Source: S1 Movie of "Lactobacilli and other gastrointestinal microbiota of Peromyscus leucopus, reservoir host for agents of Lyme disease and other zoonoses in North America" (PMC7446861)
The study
The authors survey the gut microbes of the white-footed deermouse, Peromyscus leucopus, by DNA sequencing, culture and microscopy, comparing an outbred colony (LL stock), a wild population and laboratory mice.

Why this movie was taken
Some sequence reads from colony feces had been provisionally assigned to a family of flagellated protozoa (trichomonads), so fresh cecal contents from healthy adult colony animals were examined directly under the microscope. The movie is a single-panel, greyscale phase microscopy view (400x magnification) of a wet mount of cecal contents; the caption names the flagellates filmed as Tritrichomonas sp. Intestinal bacteria form the background in the paper's related still image. No stain, fluorescent marker or experimental treatment is described; brightness reflects phase-contrast optics. Which animal was filmed is not stated. There are 100 frames; frame interval, total duration and scale are not given, and no clock or scale bar is visible in the first and last frames.

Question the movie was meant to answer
What do the flagellates in fresh cecal contents look like, how many are in view, and what, if anything, do they do over time?

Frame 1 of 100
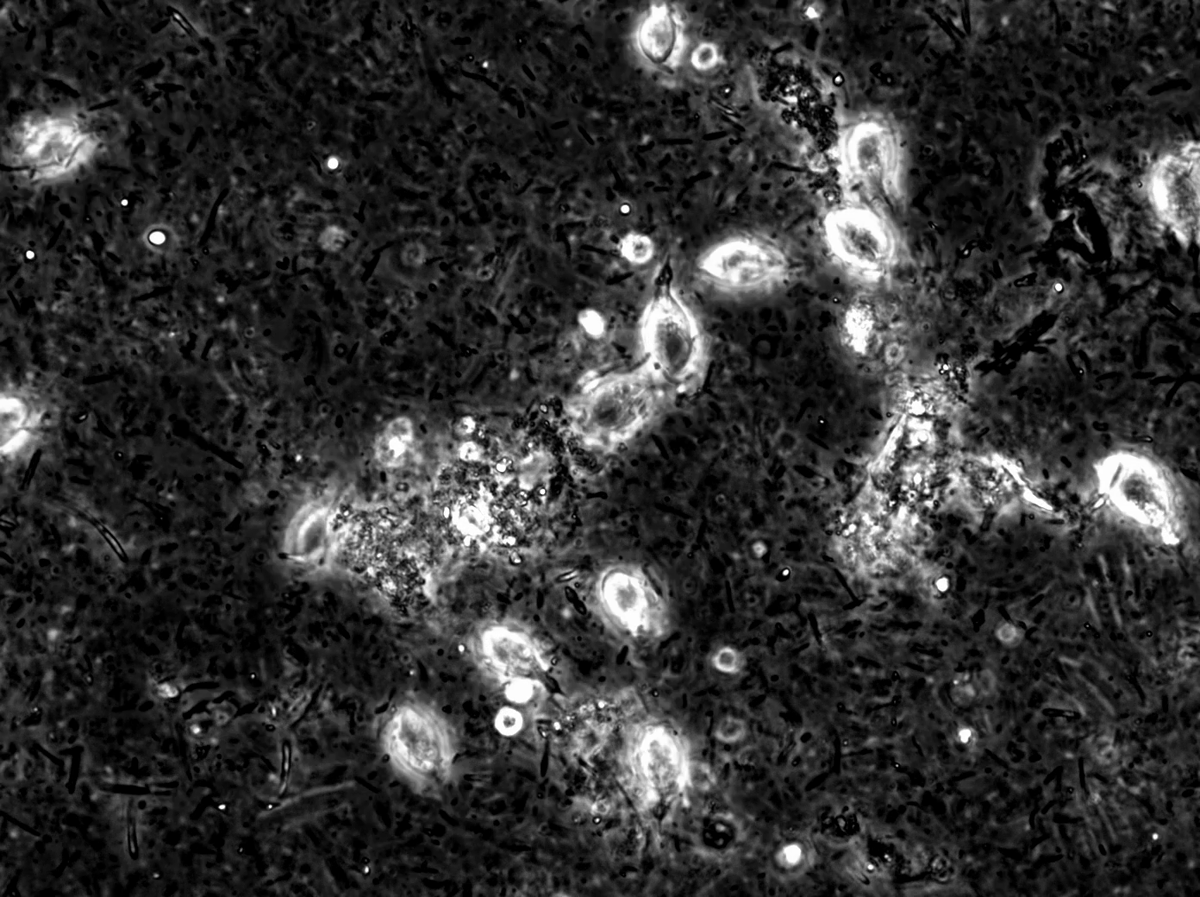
The system is the anaerobic community of a deermouse cecum, where single-celled flagellates live among dense bacteria on plant residue and host mucus. Tritrichomonas is known from other work to carry three anterior flagella that pull the cell forward. A fourth, recurrent flagellum runs back along an undulating membrane, and a stiff microtubule rod, the axostyle, often projects as a posterior spike. These cells lack respiring mitochondria, make ATP by fermentation partly in hydrogenosomes, and feed by engulfing bacteria and taking up fluid. The movie asks whether the trichomonad-like DNA reads correspond to intact, living protozoa, and what those cells do.

At the outset the flagellates are abundant and look intact: roughly 15 plump, oval to teardrop cells are in view, a few cut off by the edges, each many times larger than the surrounding rods and short bacteria. Several sit against clumps of granular digesta, possibly grazing or simply caught there. Near the center, two cells touch; one tapers to a point bearing dark material, probably its axostyle tip with debris attached. Contact alone does not show division. Fine fringes along some cell margins may be undulating membranes, but motility cannot be judged from one still frame.

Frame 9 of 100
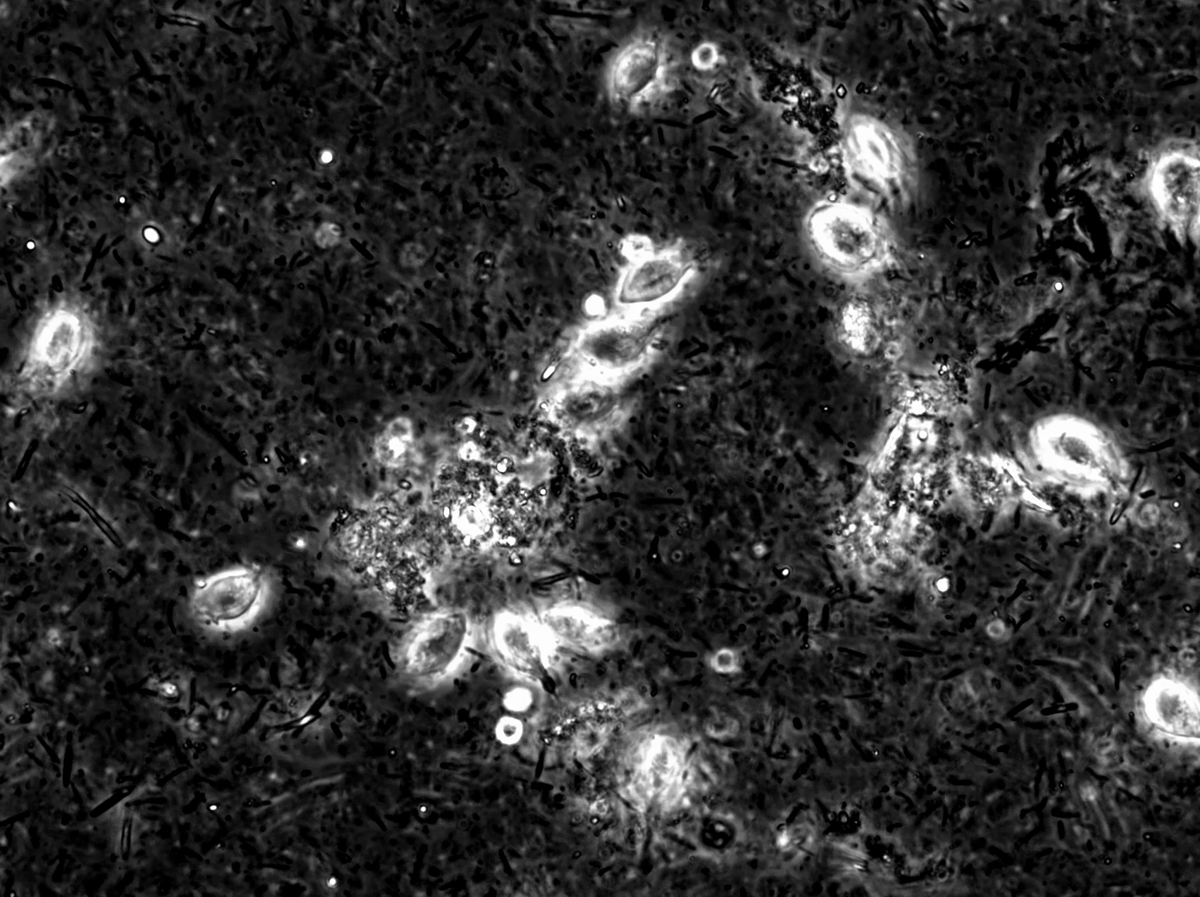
The flagellates are alive and swimming under their own power. Neighbours travel in different directions while the digesta clumps and small refractile bodies around them barely move, which rules out bulk flow as the main cause. The cell at the edge of the large clump turned and left it, so it was not trapped there. Another entered from the left, one below the clump moved up toward it, and a newcomer arrived at the right edge.

Progress is slow and comes with turning, probably because anterior flagella pull each cell through dense bacteria and mucus; individual flagella cannot be followed here. At least two travellers trail a tapered end, which fits a posterior axostyle. Others, including the pair beside the upper clump, mainly pivot in place, perhaps held by debris or by that spike.

Near the center, a third cell has joined the original pair, and two formerly separate cells now touch below the clump. These new contacts arose by approach, not division.

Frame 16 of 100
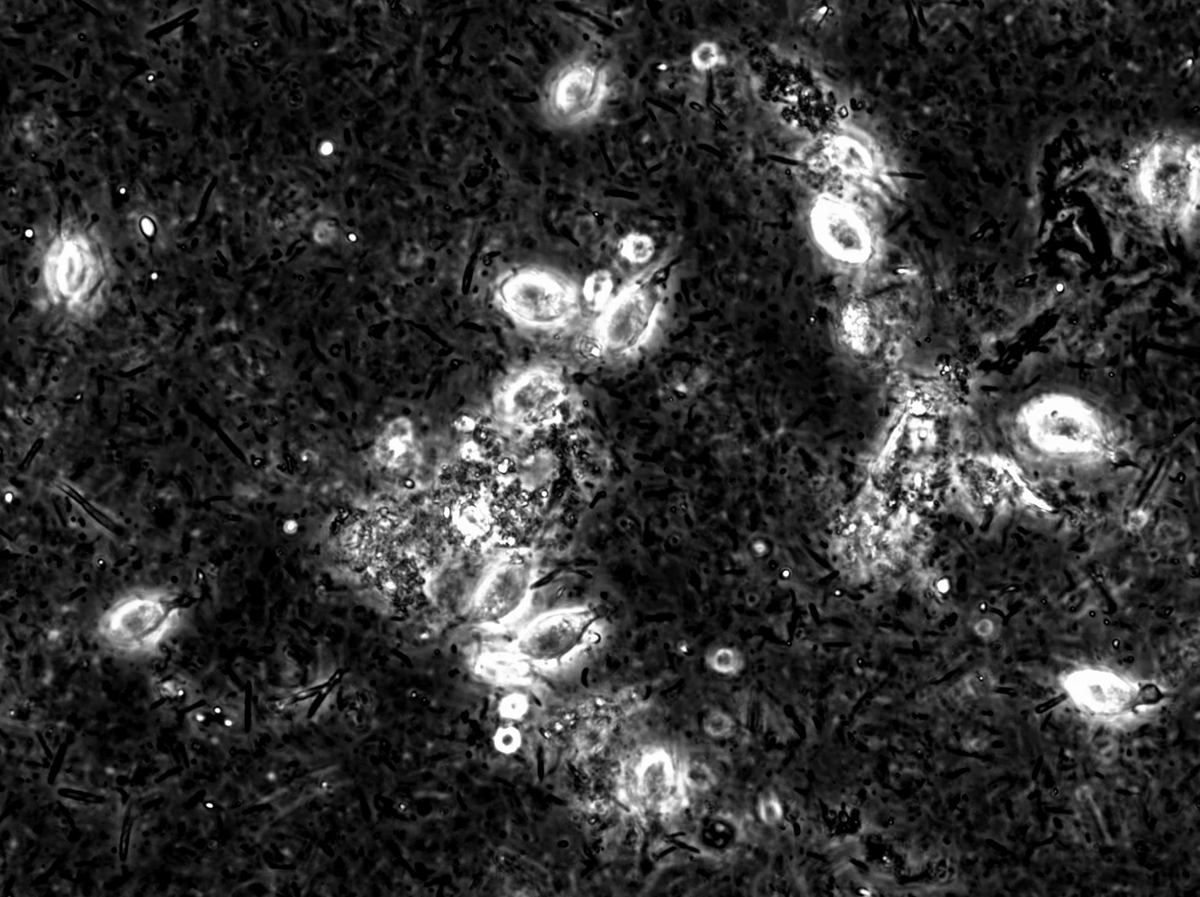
The flagellates make and break contact as each swims its own course. The central trio has come apart: the middle cell slid out toward the left, the lower one moved to the clump's upper edge, and the third turned beside the small round bodies. All three stayed whole and plump, so the contact was probably a chance crowding on shared debris rather than cell division.

Below the clump, another cell swam toward its two neighbours, brushed the nearer one, then turned up against the granular material. It may be drawn to bacteria there or simply stopped by the obstacle; no engulfment is visible.

The posterior-spike reading gets stronger support: the leftmost-travelling cell near the clump and the one that came in at the right both advance blunt end first, trailing narrow tips with particles attached. The axostyle tip is probably sticky, which would also explain how some cells become tethered and only pivot, as the upper-right pair still does.

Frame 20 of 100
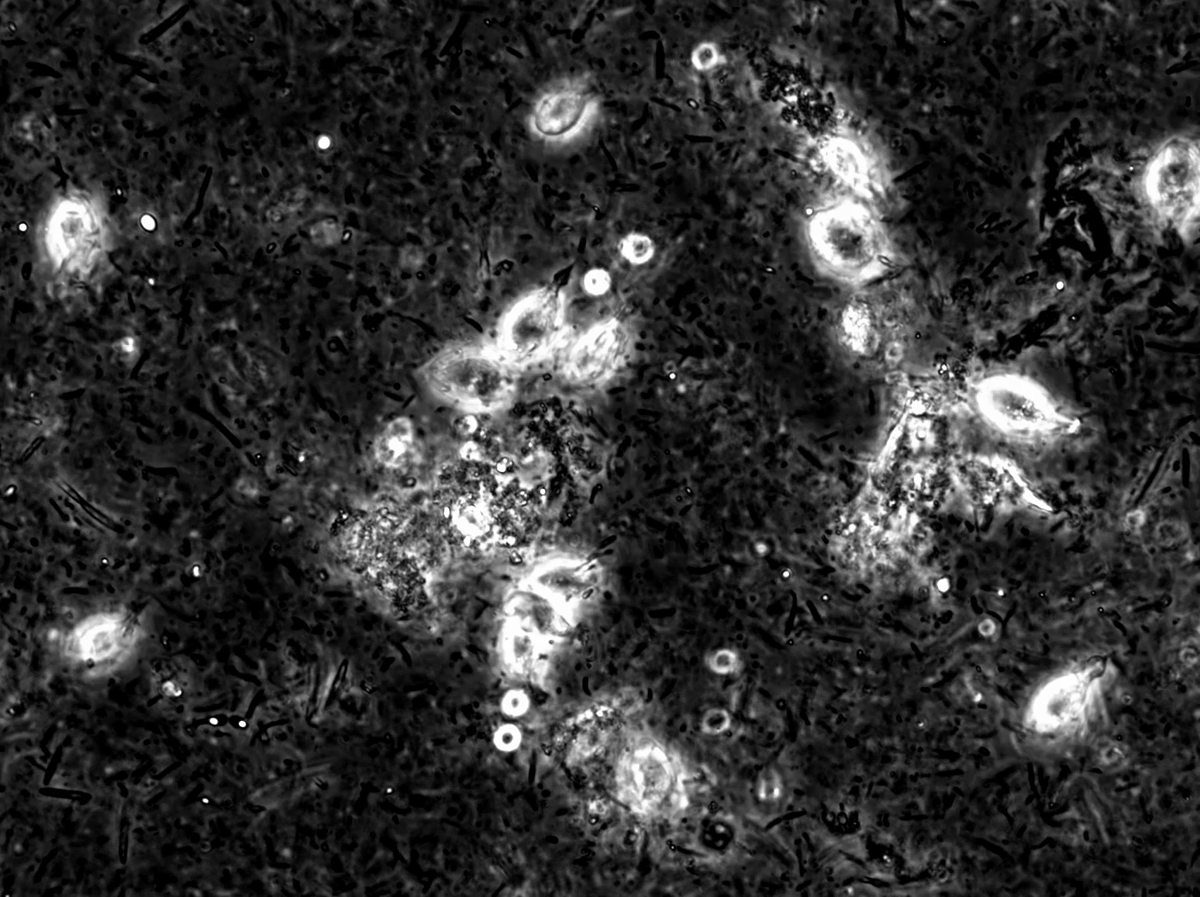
The flagellates keep swimming blunt end first and regroup as their paths cross. The central trio, apart a moment ago, has crowded together again above the clump. One cell turned away from the small round bodies and moved down, its neighbour followed, and the third slid left along the clump's edge. This repeated parting and meeting, with three whole cell bodies throughout, strengthens the case for chance crowding over division.

The turning cell trailed a narrow, debris-bearing tip as it set off, and its neighbour now shows a similar one behind it. The traveller at the lower left, the one at the lower right and the one nearing the right-hand debris also trail their points, so the posterior axostyle reading now rests on several cells.

Below the clump, three cells have packed together in a stack, the uppermost having swung outward with its tip away from the others. They probably bend and slide because they are soft-bodied and share a cramped space. The upper-right pair stays in place, its lower member only pivoting, as expected if it is tethered.

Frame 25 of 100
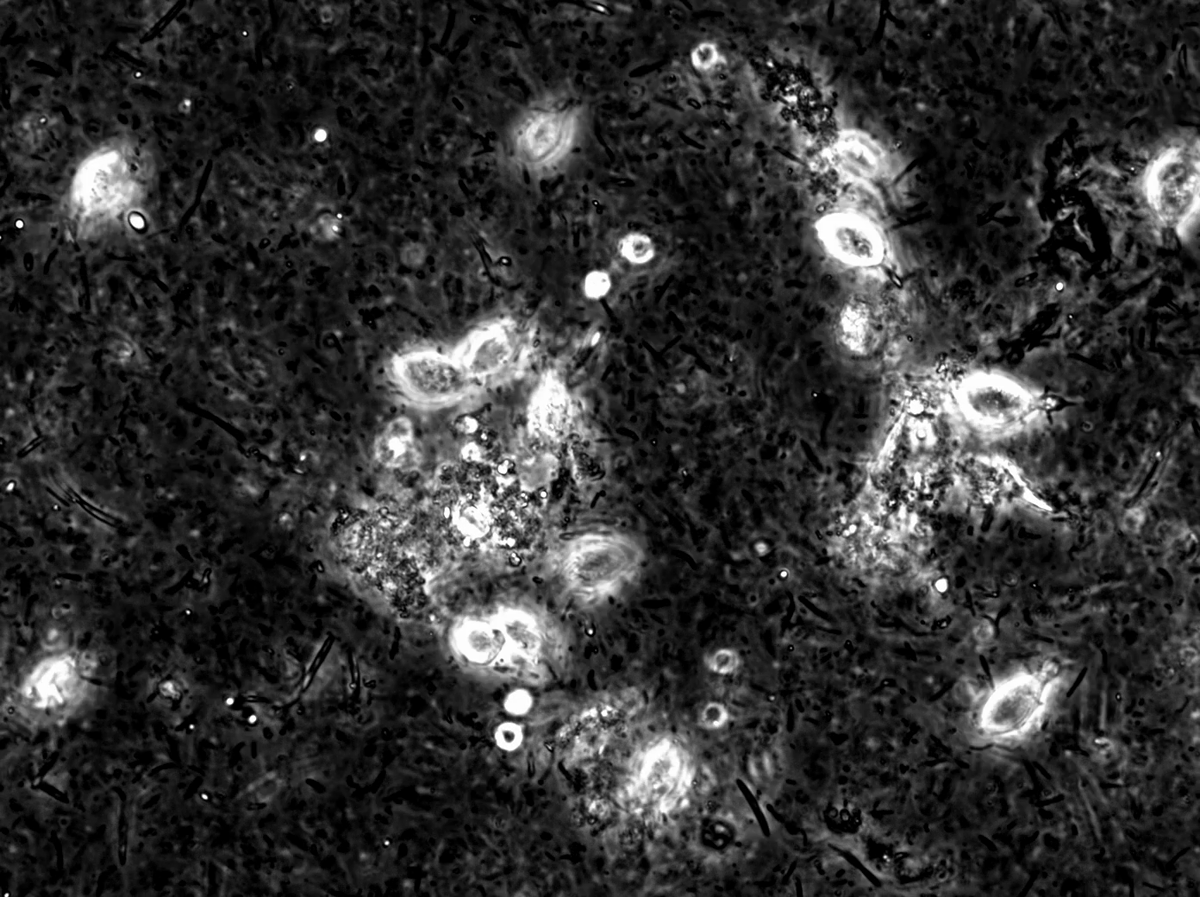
Both crowds of flagellates are loosening as single cells swim off. In the central trio, two cells slid left together, still touching, while the third turned down along the clump's flank and drove its blunt end into the granular material. A slender rod, probably a bacterium or plant fragment, lay along its trailing side for a few frames and then stayed put as the cell moved on, so it was not fixed to the axostyle. The push into the clump could be grazing or simply obstruction; no uptake is visible.

Below the clump, the uppermost of the three stacked cells pulled free and moved right. Fringes now lie along its margin, consistent with an undulating membrane, though focus could produce similar lines. The two left behind rotated from a stack into a side-by-side pair that resembles a dividing cell, but it formed from two whole cells.

Elsewhere, the lower-left and lower-right swimmers continued left, the latter turning as it went, and the upper-left cell headed up and right. The lower cell of the upper-right pair still only pivots, as if tethered.

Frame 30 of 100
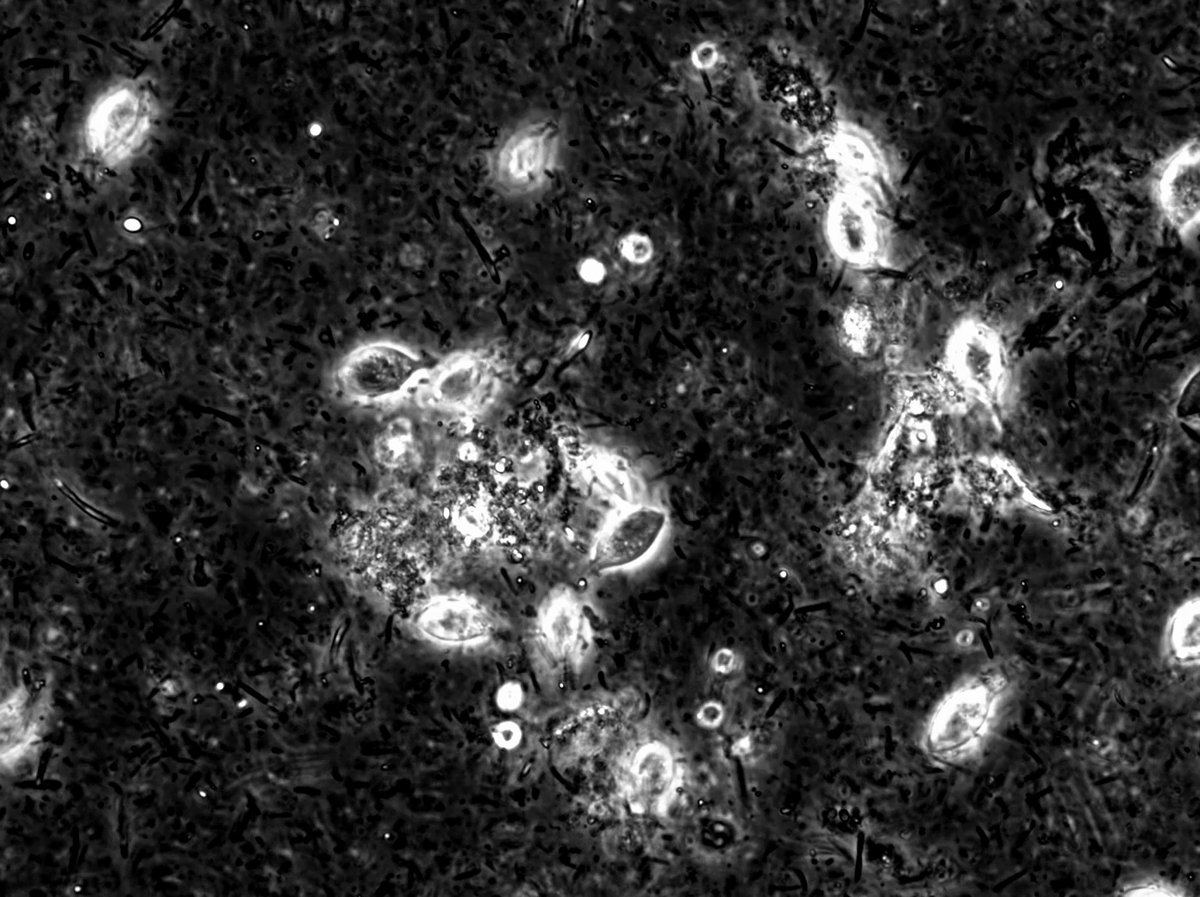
The flagellates that looked paired are again proving to be separate swimmers. Below the clump, the side-by-side pair split into two whole cells, one heading to the clump's lower edge and the other away to the right, which further weakens the division reading.

The cell pressed against the clump's flank did not stay to feed: it slid down along the surface, dragging dark granular matter behind it, until it met the cell that had freed itself earlier. That cell had turned and now shows a lemon-shaped outline.

The left-moving pair is still joined, but only at a drawn-out tip with a small bead. Since these two came together by swimming, the link is probably an axostyle tip or sticky debris rather than a late division bridge.

The cell on the right-hand debris swung upright as it slid up along the material. Its tip, trailing downward, was carried more than half a body length with it, so it is not anchored there. Others kept cruising: the lower-left cell is leaving the field, while new cells enter at the right and bottom edges, so the number in view reflects traffic.

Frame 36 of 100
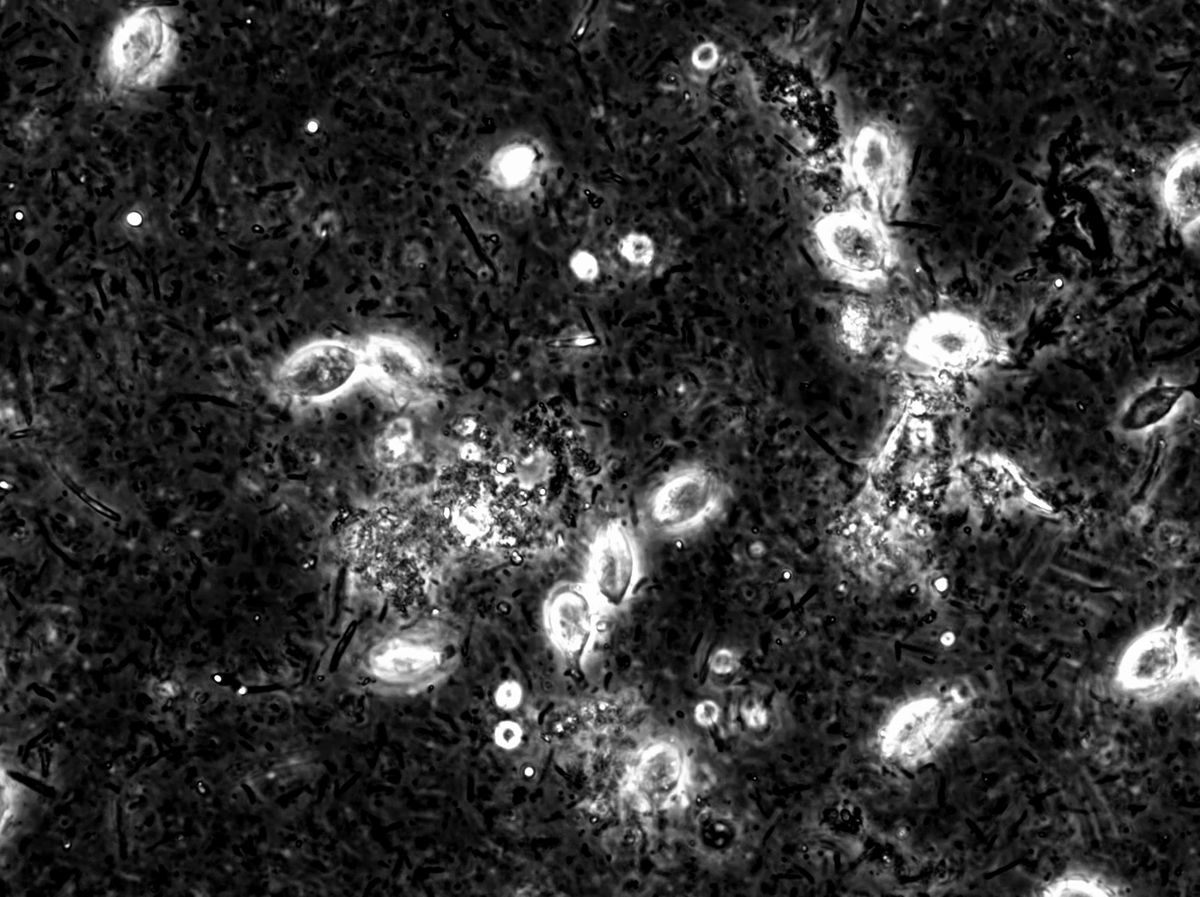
The flagellates keep trading neighbours by swimming. The lemon-shaped cell pulled away from the clump's flank up and to the right, and its trailing end drew into a tail before coming free. Its former partner slid down and met the cell below, so a new "pair" formed without division.

The left-moving pair is still joined, but both cells travelled left together and the link closed up, whereas daughters finishing division usually pull apart. The leader's tip still points back at its follower, so it may be towing it.

The cell at the clump's lower edge left, trailing a dark particle on its narrow tip, again suggesting a sticky axostyle. The cell on the right-hand debris has swung nearly horizontal with its tip out to the side, turning against the debris as it slides along.

The upper-middle cell became compact and bright, probably because it tipped end-on, although rounding up is possible. A slender, dark-bodied cell and another flagellate moved in from the right.

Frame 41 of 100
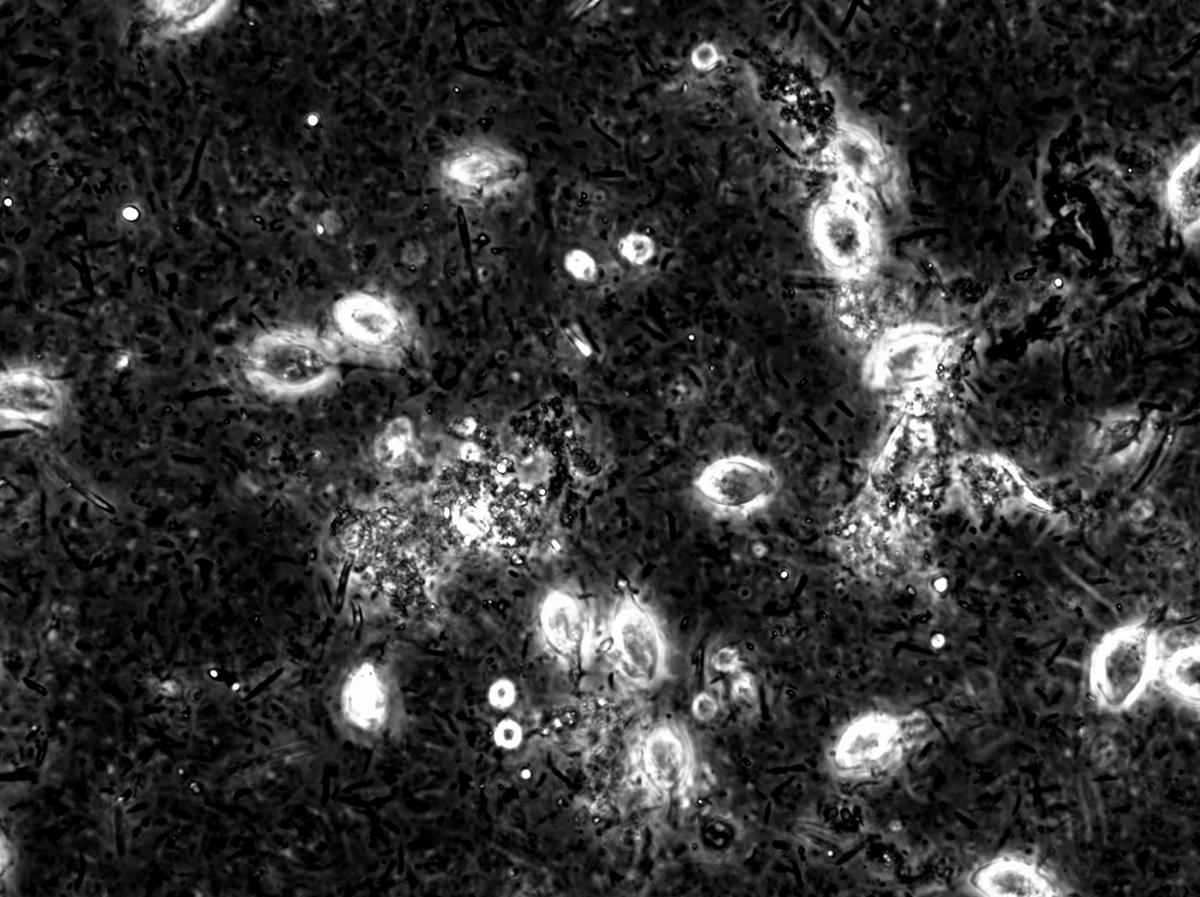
The flagellates keep sliding past one another, and the newest "pair" again behaves as two independent cells. Below the clump, the upper cell slid down its neighbour's flank until they lay side by side, their debris-bearing tips pointing in opposite directions. A gap is now opening between them. Each is probably pulled by its own anterior flagella, so their contact does not read as division.

In the left-moving pair, the follower swung up around the leader's tip rather than trailing passively, which weakens my towing idea. At the lower right, the cell that came in earlier trails a dark-tufted tip, and a second flagellate has entered close behind it, already almost touching.

The compact, bright upper-middle cell is elongated again and has moved left, favouring a temporary tilt over lasting rounding. The cell that left the clump's lower edge has meanwhile become compact and bright as it turned, probably for the same reason.

The lemon-shaped cell swam right. It tapers at both ends and shows no spike now, so its outline alone does not tell front from rear. The slender, dark-bodied cell has blurred, probably by changing depth. One flagellate entered at left as the upper-left one was leaving.

